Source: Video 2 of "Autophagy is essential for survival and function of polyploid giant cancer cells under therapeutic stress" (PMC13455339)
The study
The authors use human breast cancer (MDA-MB-231) and ovarian cancer (HEY) cells, paclitaxel-induced PGCCs (enlarged cells with large or multiple nuclei) and the daughter cells they produce, and test what autophagy does in their survival and movement.

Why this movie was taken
It is part of the scratch wound assay. A confluent layer on collagen I is scratched with a pipette tip, washed, incubated with Hoechst and imaged live at 37 °C. Single panel: transmitted light (grey) with Hoechst-stained nuclei (blue). The dark blue dot and line drawn on the frames appear to be tracking marks for one cell, presumably a PGCC. Stated duration 12 h; about 25 distinct frames, so probably about 30 min apart (inferred). No clock or scale bar is visible. The cell line and whether these are parent or daughter cells are not stated for this movie.

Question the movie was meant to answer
Does a PGCC move after the scratch is made, and if so, how and where relative to the wound?

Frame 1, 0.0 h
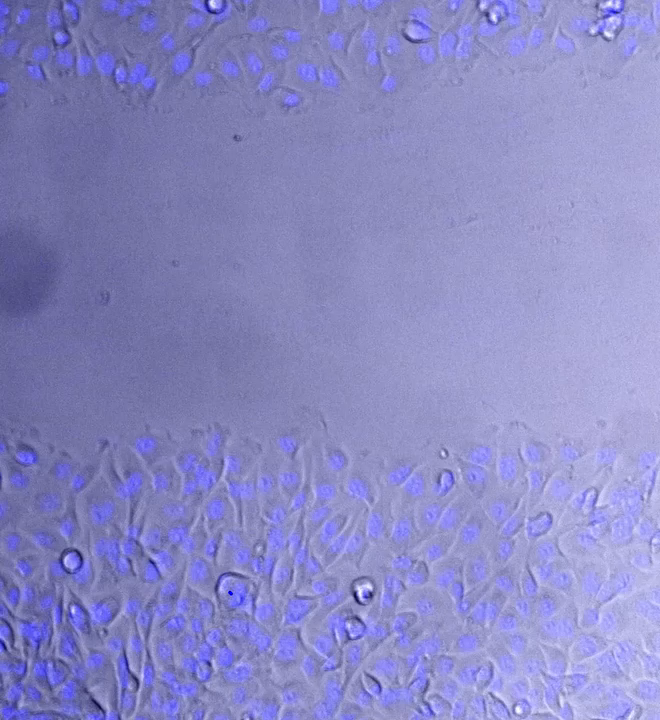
This is a sheet of human cancer cells on collagen I, cut by a scratch that has left two facing margins and a bare strip between them. Scratching removes neighbours and frees space, and in other wounded cultures the edge cells respond by extending Rac- and Arp2/3-driven lamellipodia, gripping collagen through integrins and pulling forward by actomyosin contraction. Mesenchymal-like cells such as MDA-MB-231 have weak cadherin junctions, so they tend to advance as loosely connected individuals. The experiment asks whether a PGCC, carrying extra genome copies and a large cytoplasm, can join this movement. Autophagy may support it by recycling adhesions and supplying energy, but nothing here reports autophagy; Hoechst shows only DNA.

At this point the wound is open, with no nuclei in the gap and a ragged margin. Many cells behind the lower margin are spindle-shaped and lie roughly across the wound edge, an alignment that could precede the scratch. The marked cell sits several cell rows back, surrounded by neighbours. Its large body and broad, possibly lobed nucleus fit a PGCC, though ploidy cannot be read from this image. Its thick, refractile rim suggests that it is partly rounded and weakly spread, with no obvious leading edge yet. To reach the gap it would have to pass through or over the crowd.

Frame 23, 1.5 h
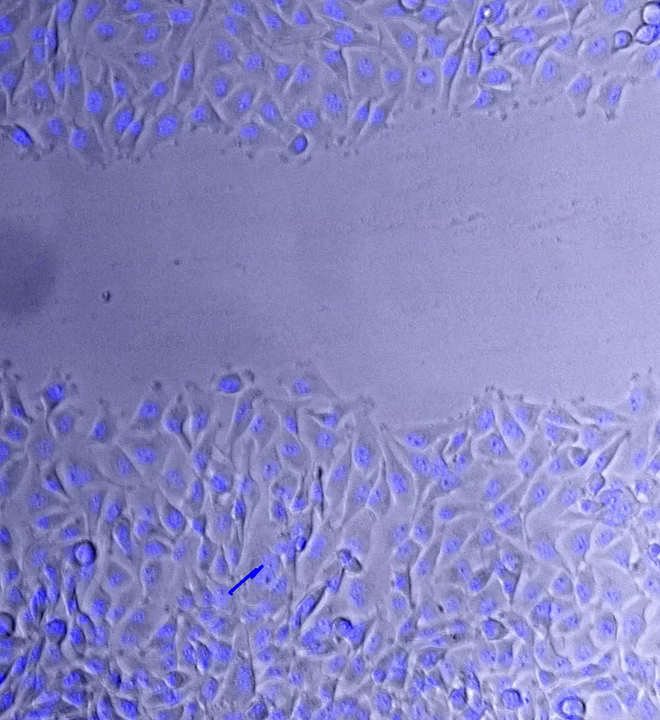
Both cell sheets are now crawling into the wound, narrowing it by roughly a quarter to a third while debris on the bare strip stays put. Edge cells extend broad, ruffled protrusions onto the collagen, probably Rac-driven, and nuclei follow behind them. Several rows back the cells also shift toward the gap, so room opens behind the leaders and the marked cell need not cross a stationary crowd, as I suggested earlier.

The marked cell loses its thick refractile rim by 0.5 h while another rounded cell nearby keeps its own, so it has most likely flattened onto the substrate. Its drawn track jumps obliquely, toward the wound and along it, in that half hour, doubles back slightly by 1.0 h and then steps forward again. The broad nucleus tells a different story: it moves little while the cell flattens and makes its largest shift, about twice either earlier one, between 1.0 and 1.5 h. Re-spreading may thus account for much of the first jump, with crawling starting afterwards, although crowded nuclei make the first hour uncertain. The cell still lags: its nucleus gains only about a third as much ground toward the gap as the lower edge does.

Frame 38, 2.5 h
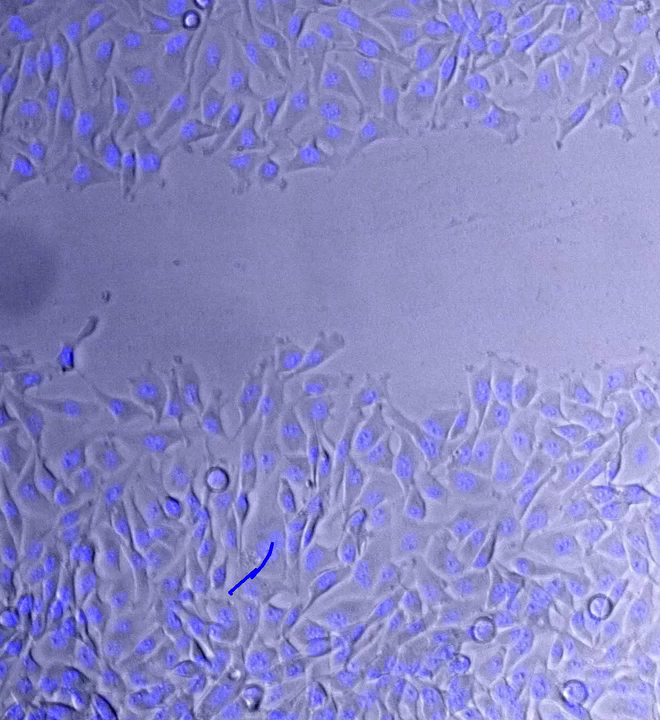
The marked cell keeps crawling and now holds rough pace with the margin instead of lagging behind it. Its nucleus advances in both half hours, slightly more in the first, and the track bends from oblique to nearly straight toward the wound. This displacement comes well after flattening, so re-spreading alone cannot explain it. A broad, smooth area, probably its thin lamella, lies on the wound side of its faint nucleus, and granular cytoplasm lies behind, suggesting front-rear polarity. As the rows ahead move on, they could free substrate for its own crawling or drag it along; the track cannot separate these.

The gap narrows by roughly another fifth. One lower-edge cell first extends a narrow arm, then brings its body forward, trailing a thin tail, which supports weakly coupled migration. Behind the edge, a newly rounded cell stays round for at least half an hour; mitotic entry or detachment could explain it.

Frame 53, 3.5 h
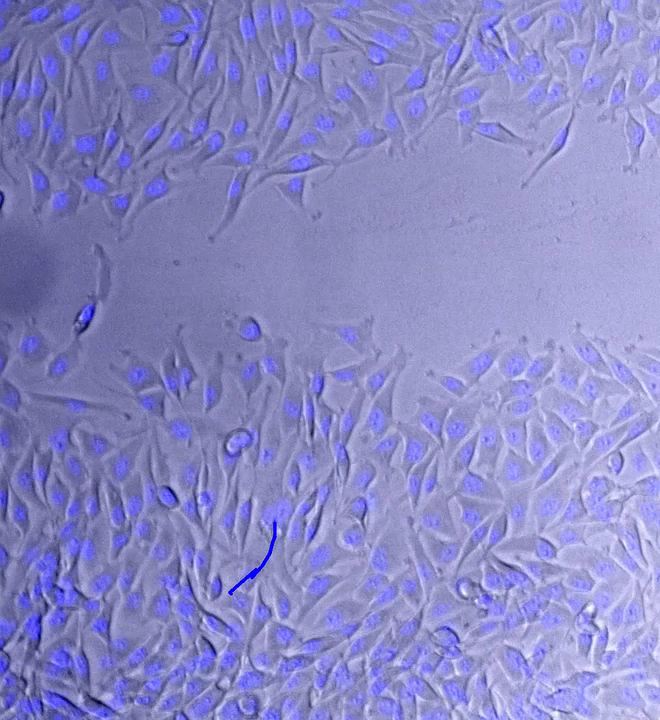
The marked cell keeps crawling, now almost straight toward the wound, and its nucleus covers similar ground in the two half hours. A compact neighbour just behind it drifts slightly away from the gap meanwhile, so the cell is not simply carried by a coherent sheet; own traction is now more likely, although local pulling remains possible. Its nucleus appears broad, pale and lobed, with granular cytoplasm trailing. The paleness could reflect flattening, and the form supports a PGCC without proving ploidy.

The gap narrows further as edge cells become longer and more separate. The leader at one end of the lower margin extends its arm first, then moves its nucleus roughly half as far again as the marked cell moves. Several upper-edge cells also stretch into spindles, consistent with mesenchymal crawling.

The rounded cell behind the lower edge turns oval, with two bright lobes by 3.5 h, while sliding toward the gap above flat neighbours. Late mitosis is possible, but the sliding suggests that it is only loosely attached, and separated daughters are not yet clear.

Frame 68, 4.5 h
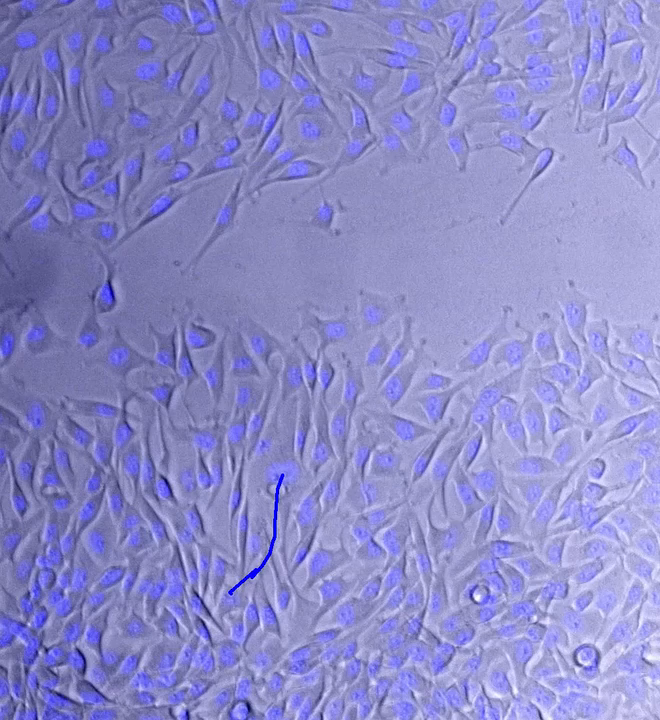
The marked cell crawls faster toward the wound, making one long step and then a clearly shorter one in which the track veers slightly along the margin. It now outpaces the nearest edge cells and gains on the margin. A compact, rounded neighbour barely advances meanwhile, which strengthens the case for the marked cell's own traction through a spread lamella. Its broad nucleus, now clear of neighbours, covers about three times the area of a typical one nearby and carries roughly 3.5 times the Hoechst signal; this uncalibrated overlay supports extra DNA without proving ploidy. The nucleus is indented at the rear, where granular material gathers, perhaps vesicles near the centrosome; nothing identifies them as autophagic.

The wound closes further as upper-edge cells enter as spindles, one holding the sheet by only a thin strand. At one end, a cell between the margins pulls its body along its extended arm and appears to touch the upper sheet, probably the first bridge. A lower-edge cell instead flattens and slides along the wound, so not every cell heads straight across.

The bilobed round cell shrinks to a small refractile clump and is gone by 4.5 h. The two flat nuclei left in its place can be followed back to neighbours already beneath it at 3.5 h, so completed division is not supported; loss of a loosely attached, perhaps dying cell is likelier.

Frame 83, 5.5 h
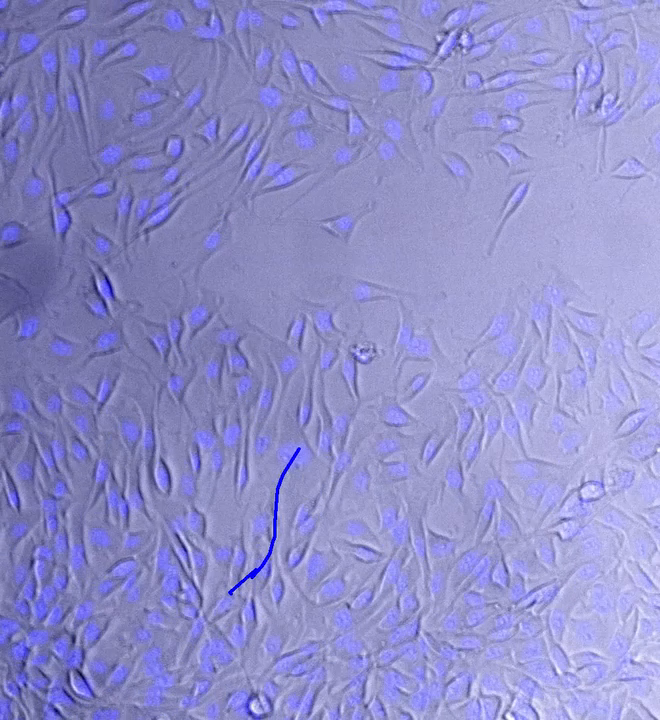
The marked cell keeps crawling but slows, covering less ground in each successive half hour. Its track now runs obliquely, toward the wound and along the margin, so the veer seen earlier has become a sustained turn. It roughly keeps pace with the nearest edge cells rather than outpacing them. Elongated neighbours ahead may deflect it into freer substrate, though a shift in its own lamella could also turn it. Its broad, pale nucleus travels with the track, but its body edge is too faint to show polarity.

At the end of the wound where the first bridge formed, a lower-edge cell moves up against the bridging cell, and the two sheets nearly merge. Elsewhere a detached upper cell spreads arms sideways and drifts along the gap, while a lone spindle keeps following its forward arm, so isolated cells set their own direction.

A flat cell near the lower edge rounds up, then becomes granular and blebbed, suggesting apoptosis more than orderly division. Similar granular cells in the upper sheet could also be dying; imaging light or Hoechst may contribute.

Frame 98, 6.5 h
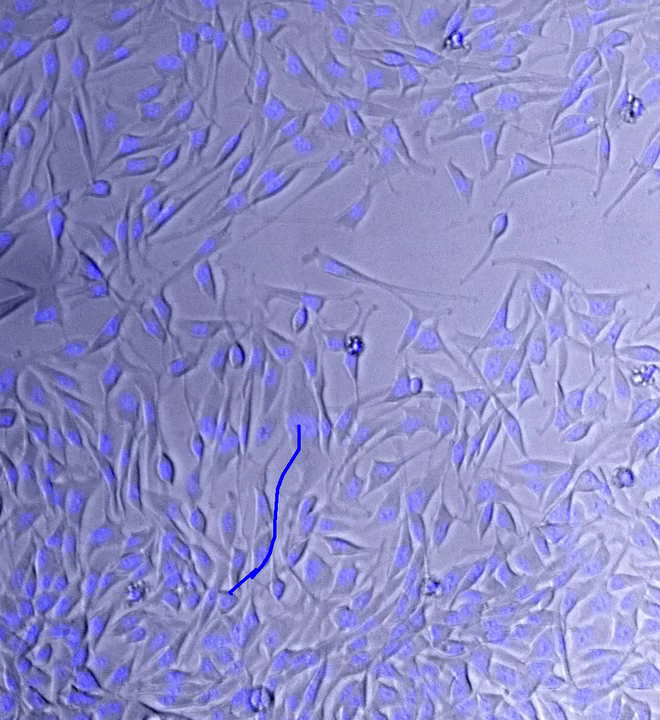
The marked cell keeps crawling and picks up again, straightening its course toward the wound; its nucleus covers only a little less ground in the second half hour than in the first. The oblique turn I called sustained was therefore temporary, consistent with steering around neighbours. A smooth, fan-shaped region extends from its broad nucleus toward the gap, probably a lamella, and spindle cells line both sides of it without stopping the advance.

Edge cells vary more. One lower-edge cell stretches obliquely into the gap and drags a very long tail, suggesting that its rear adhesions release slowly. The lone spindle draws its body along its forward arm, whereas the detached upper cell drifts back and reaches toward its own sheet. Near the first bridge, a lower cell advances to an upper spindle, extending closure.

The blebbed cell condenses into dark clumps, strengthening the case for apoptosis. More granular cells appear in both sheets, though sharper focus may reveal some of them.

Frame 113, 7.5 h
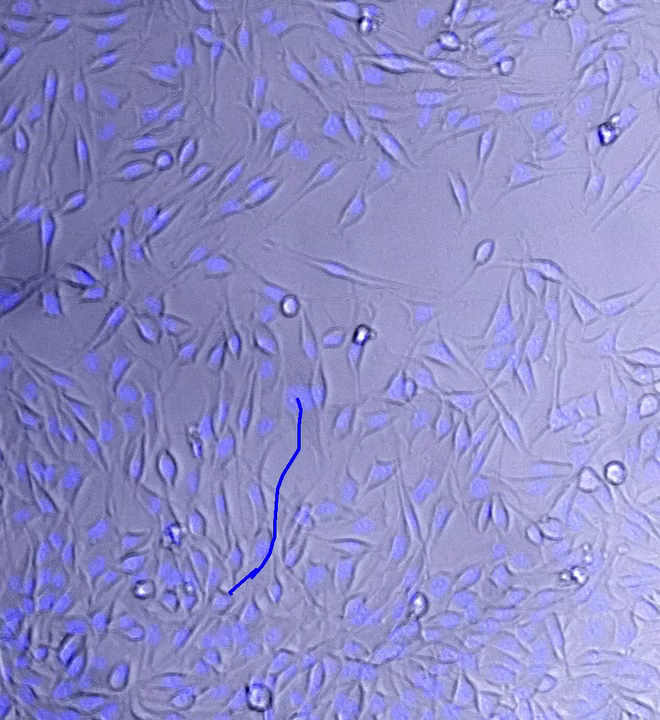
The marked cell is still crawling toward the wound at a similar pace, its nucleus moving slightly less in the second half hour. A smooth, probable lamella still lies ahead of its broad nucleus, so it appears polarized. A narrow spindle neighbour lies close against one flank and advances about as fast. The track veers slightly away from this spindle, but the nucleus does not clearly turn, so steering by crowding is not established.

Ahead of it, a compact spindle cell rounds up by 7.5 h; mitotic entry or detachment could explain this. Other cells round too, though a focus change makes their rims more conspicuous. The cell that had condensed into clumps becomes smooth and bright with one remaining bleb, which makes its death less certain.

Closure advances mainly at the bridged end, where a lower-edge cell moves its nucleus beside one from the opposite sheet and flattens. The lone spindle keeps pulling itself along its forward arm toward the lower sheet. In contrast, the long-tailed cell loses its broad front, becomes bipolar and slips slightly backward, suggesting that its anchored rear is restraining it. The wider gap also narrows, its largest nucleus-free patch losing roughly a sixth of its width.

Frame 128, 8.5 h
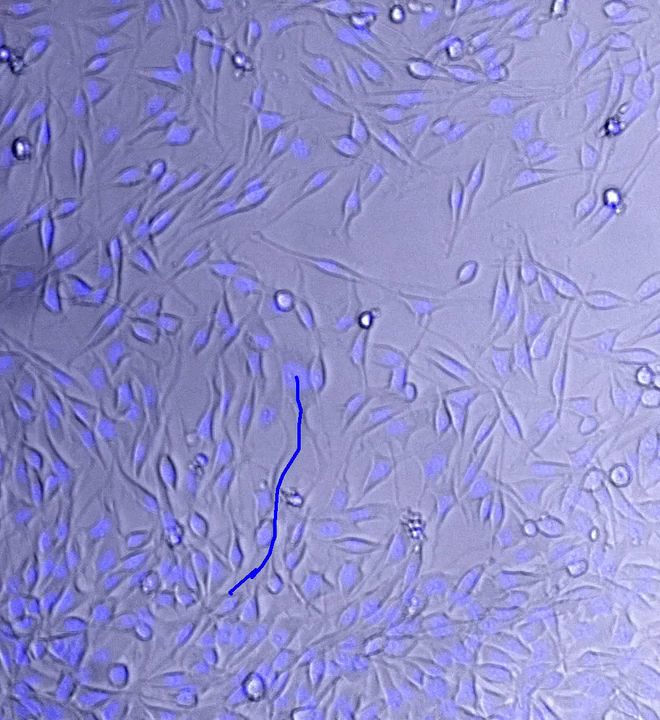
The marked cell keeps advancing almost straight toward the wound, at a steady pace slightly below its earlier one. Its nucleus covers similar ground in the two half hours, so the near-stop of the drawn track at 8.5 h reflects where the mark was placed, not a stall. The narrow spindle against its flank keeps level through the first half hour, then moves only about half as far as the marked cell. Shared crowding or coupled movement therefore cannot fully account for the marked cell's motion, and the spindle is not blocking it. The broad, pale nucleus has not rounded or condensed, so the cell shows no sign of mitosis or death.

The rounded cell ahead stays round for at least an hour with no visible daughters, so a long mitosis or detachment remains open.

Closure still favours the bridged end, where nuclei from the two margins intermingle. The lone spindle, now compact, continues toward the lower sheet, while the long-tailed cell extends its leading tip and moves forward again, so its restraint was temporary.

Behind the lower edge, one cell becomes granular, then breaks into a cluster of blebs, probably apoptosis. Bright round cells newly seen in the upper sheet may be detached or dying.

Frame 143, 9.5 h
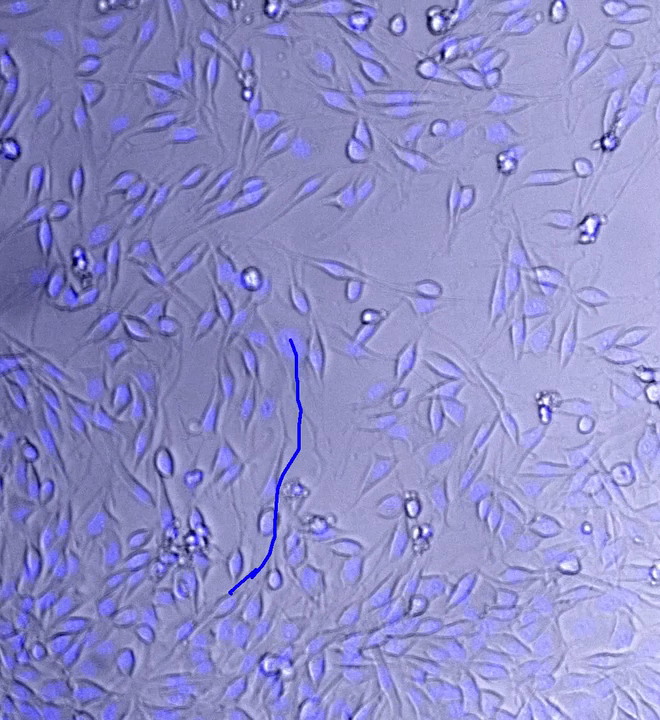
The marked cell speeds up toward the wound: it takes a longer, straight step, then a somewhat shorter one in which its track veers along the margin. The spindle at its flank advances only about three-fifths as far, which weakens the case for coupled movement and favours the cell's own traction. Its nucleus stays broad and pale, so it is still well spread, now only a row or two behind the front.

The rounded cell ahead drifts obliquely past flat nuclei and looks grainier, still without daughters after about two hours. Weak attachment, perhaps early death, now seems likelier than mitosis, and its departure may free space in front of the marked cell.

The lone spindle reaches a lower-edge cell, making another contact across the wound, while the long-tailed cell shortens its leading tip. The wider gap barely changes.

Blebbing spreads: several cells behind the lower edge break into clusters, and others fragment in the upper sheet and at the bridged end, probably by apoptosis, caused by drug history, stress or imaging light.

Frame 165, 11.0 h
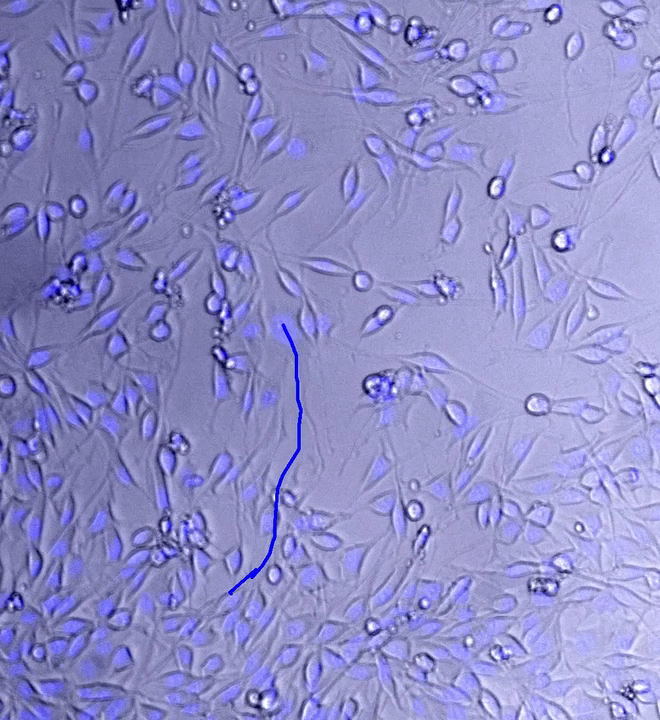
The marked cell slows and then stops just behind the front. Its track gains two short steps, toward the wound and veering along it, and neither mark nor nucleus moves measurably between 10.5 and 11.0 h, the first real halt of its nucleus. The broad, pale nucleus persists, so the cell has not rounded or died. Its flank spindle advances roughly twice as far and draws level, further evidence that the two cells are not coupled. Spindles now crowd its front, where cells of the two margins nearly meet; contact inhibition may be damping its protrusions, or this is a temporary pause.

Blebbing erupts beside it as a column of neighbours fragments by 11.0 h, probably by apoptosis. Yet several blebbed cells near the gap have become smooth and round or oval, so I called some deaths too early: blebbing may be reversible, or blebs were shed. The rounded cell ahead likewise turns smooth and oval, weakening early death. Such losses and rounding leave the wider gap thinly occupied.

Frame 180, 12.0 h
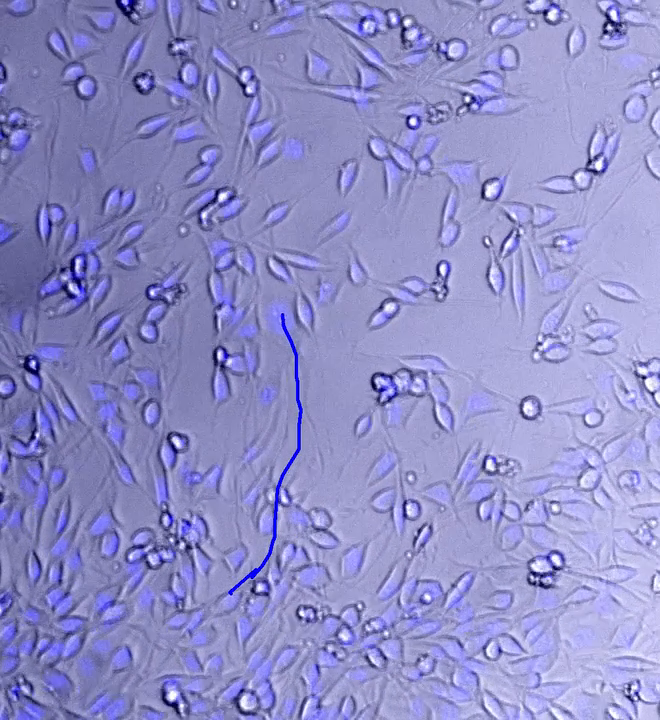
The marked cell only creeps: its nucleus edges a little farther toward the wound over the hour, and its track, still through 11.5 h, gains one short step. This shows that it is not fully arrested, but contact inhibition or reduced traction could still hold it back. Its nucleus remains broad and pale. Over 12 h, net displacement is about nine-tenths of path length and some eight times the width of its own nucleus, which shows persistent migration toward the gap. The presumed PGCC is therefore motile, probably through its own traction, though autophagy's part is untested here. In other work, MDA-MB-231 PGCCs on collagen also moved persistently, though more slowly than smaller cells (PMC6085392).

Around it, blebbing keeps giving way to other shapes. Granular clusters in the upper sheet become smooth, refractile lobes, while a rounded cell ahead becomes teardrop-shaped, apparently re-spreading. Renewed adhesion suggests that some rounding is reversible, but the smooth lobes could equally be late dying cells. New rounding and blebbing appear behind the lower edge and farther along the upper sheet, consistent with continuing stress or apoptosis. The former wound no longer has a continuous bare strip: scattered cells cross it everywhere, and its largest empty patches are no bigger than those in the thinned upper sheet.

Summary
Scratching a sheet of human cancer cells frees collagen, and the cells crawl in mostly as loosely coupled individuals, probably by Rac-driven protrusion, integrin grip and actomyosin pulling. Edge cells advance from the first hours, then stretch into spindles (3.5 h). They make a first bridge at one end by about 4.5 h. That end closes first. Elsewhere the bare strip shrinks to about 7.5 h, then changes little; by 12 h scattered cells cross it everywhere, at roughly half the density of the lower sheet, which has itself thinned. The sheets disperse into the wound instead of meeting as continuous fronts.

The marked cell, presumably a PGCC, begins several rows back with a thick rim. It flattens by 0.5 h and its nucleus then advances in nearly every half hour, staying broad and pale, at times with a probable lamella ahead. It is fastest around 3.5–4 h, dips near 5.5 h, quickens again near 9 h, and slows strongly after 10 h, with a halt near 11 h and only creeping afterwards. Other apparent stalls in the drawn track, such as at 8.5 h, are not seen in the nucleus.

From about 5.5 h, cells round and bleb, increasingly in both sheets. Some are probably apoptotic, although others smooth or re-spread. The marked cell stays flat throughout this period.

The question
Yes, the marked cell moves, mainly toward and then into the wound. It starts nearly half an original gap width behind the lower margin. It reaches about the original edge position by 6.5 h and finishes roughly a third of the original gap width beyond it (compare 0, 3.5, 6.5, 8.5 and 12 h). Its path is fairly straight, with net displacement about nine-tenths of path length. Slow but persistent movement is also reported for MDA-MB-231 PGCCs on collagen (PMC6085392).

The movie answers direction and relative distance clearly, but the whole question only partly. The marked nucleus has about three times the area and roughly 3.5 times the Hoechst signal of a typical neighbour, which supports polyploidy without measuring it. Absolute speed needs a scale bar, and own traction is inferred from unequal neighbour movement. One cell cannot represent all PGCCs, and autophagy is untested.

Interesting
1. The marked cell flattens before its nucleus makes its first large advance. It may be recovering from scratch or wash stress, or re-spreading after failed division or mitotic slippage. Recovery seems likelier; confidence is low. Imaging before the scratch with labelled histone and tubulin would separate these.

2. The marked cell stays spread while many smaller neighbours bleb or round. This could reflect greater stress resistance or stronger adhesion, or chance in one cell. In other work PGCCs survived paclitaxel while smaller cells died (PMC6085392), and Hoechst at tens of nanomolar already slowed proliferation (PMC11468280). The rise in rounding is clear, but its cause and any PGCC protection are uncertain. Caspase and membrane-integrity dyes, with reduced-light and no-Hoechst controls, would test toxicity; scoring many cells by measured DNA content would test protection.

3. The marked cell outruns its flank spindle at 8.5–9.5 h, then slows while that spindle keeps going (9.5–11 h). It may cycle its own protrusion and adhesion, or respond to cells crowding its front. Partial independence is moderately secure; the cause of the slowing is not. Traction-force imaging with labelled actin and paxillin, comparing sparse and crowded cells, would distinguish them.

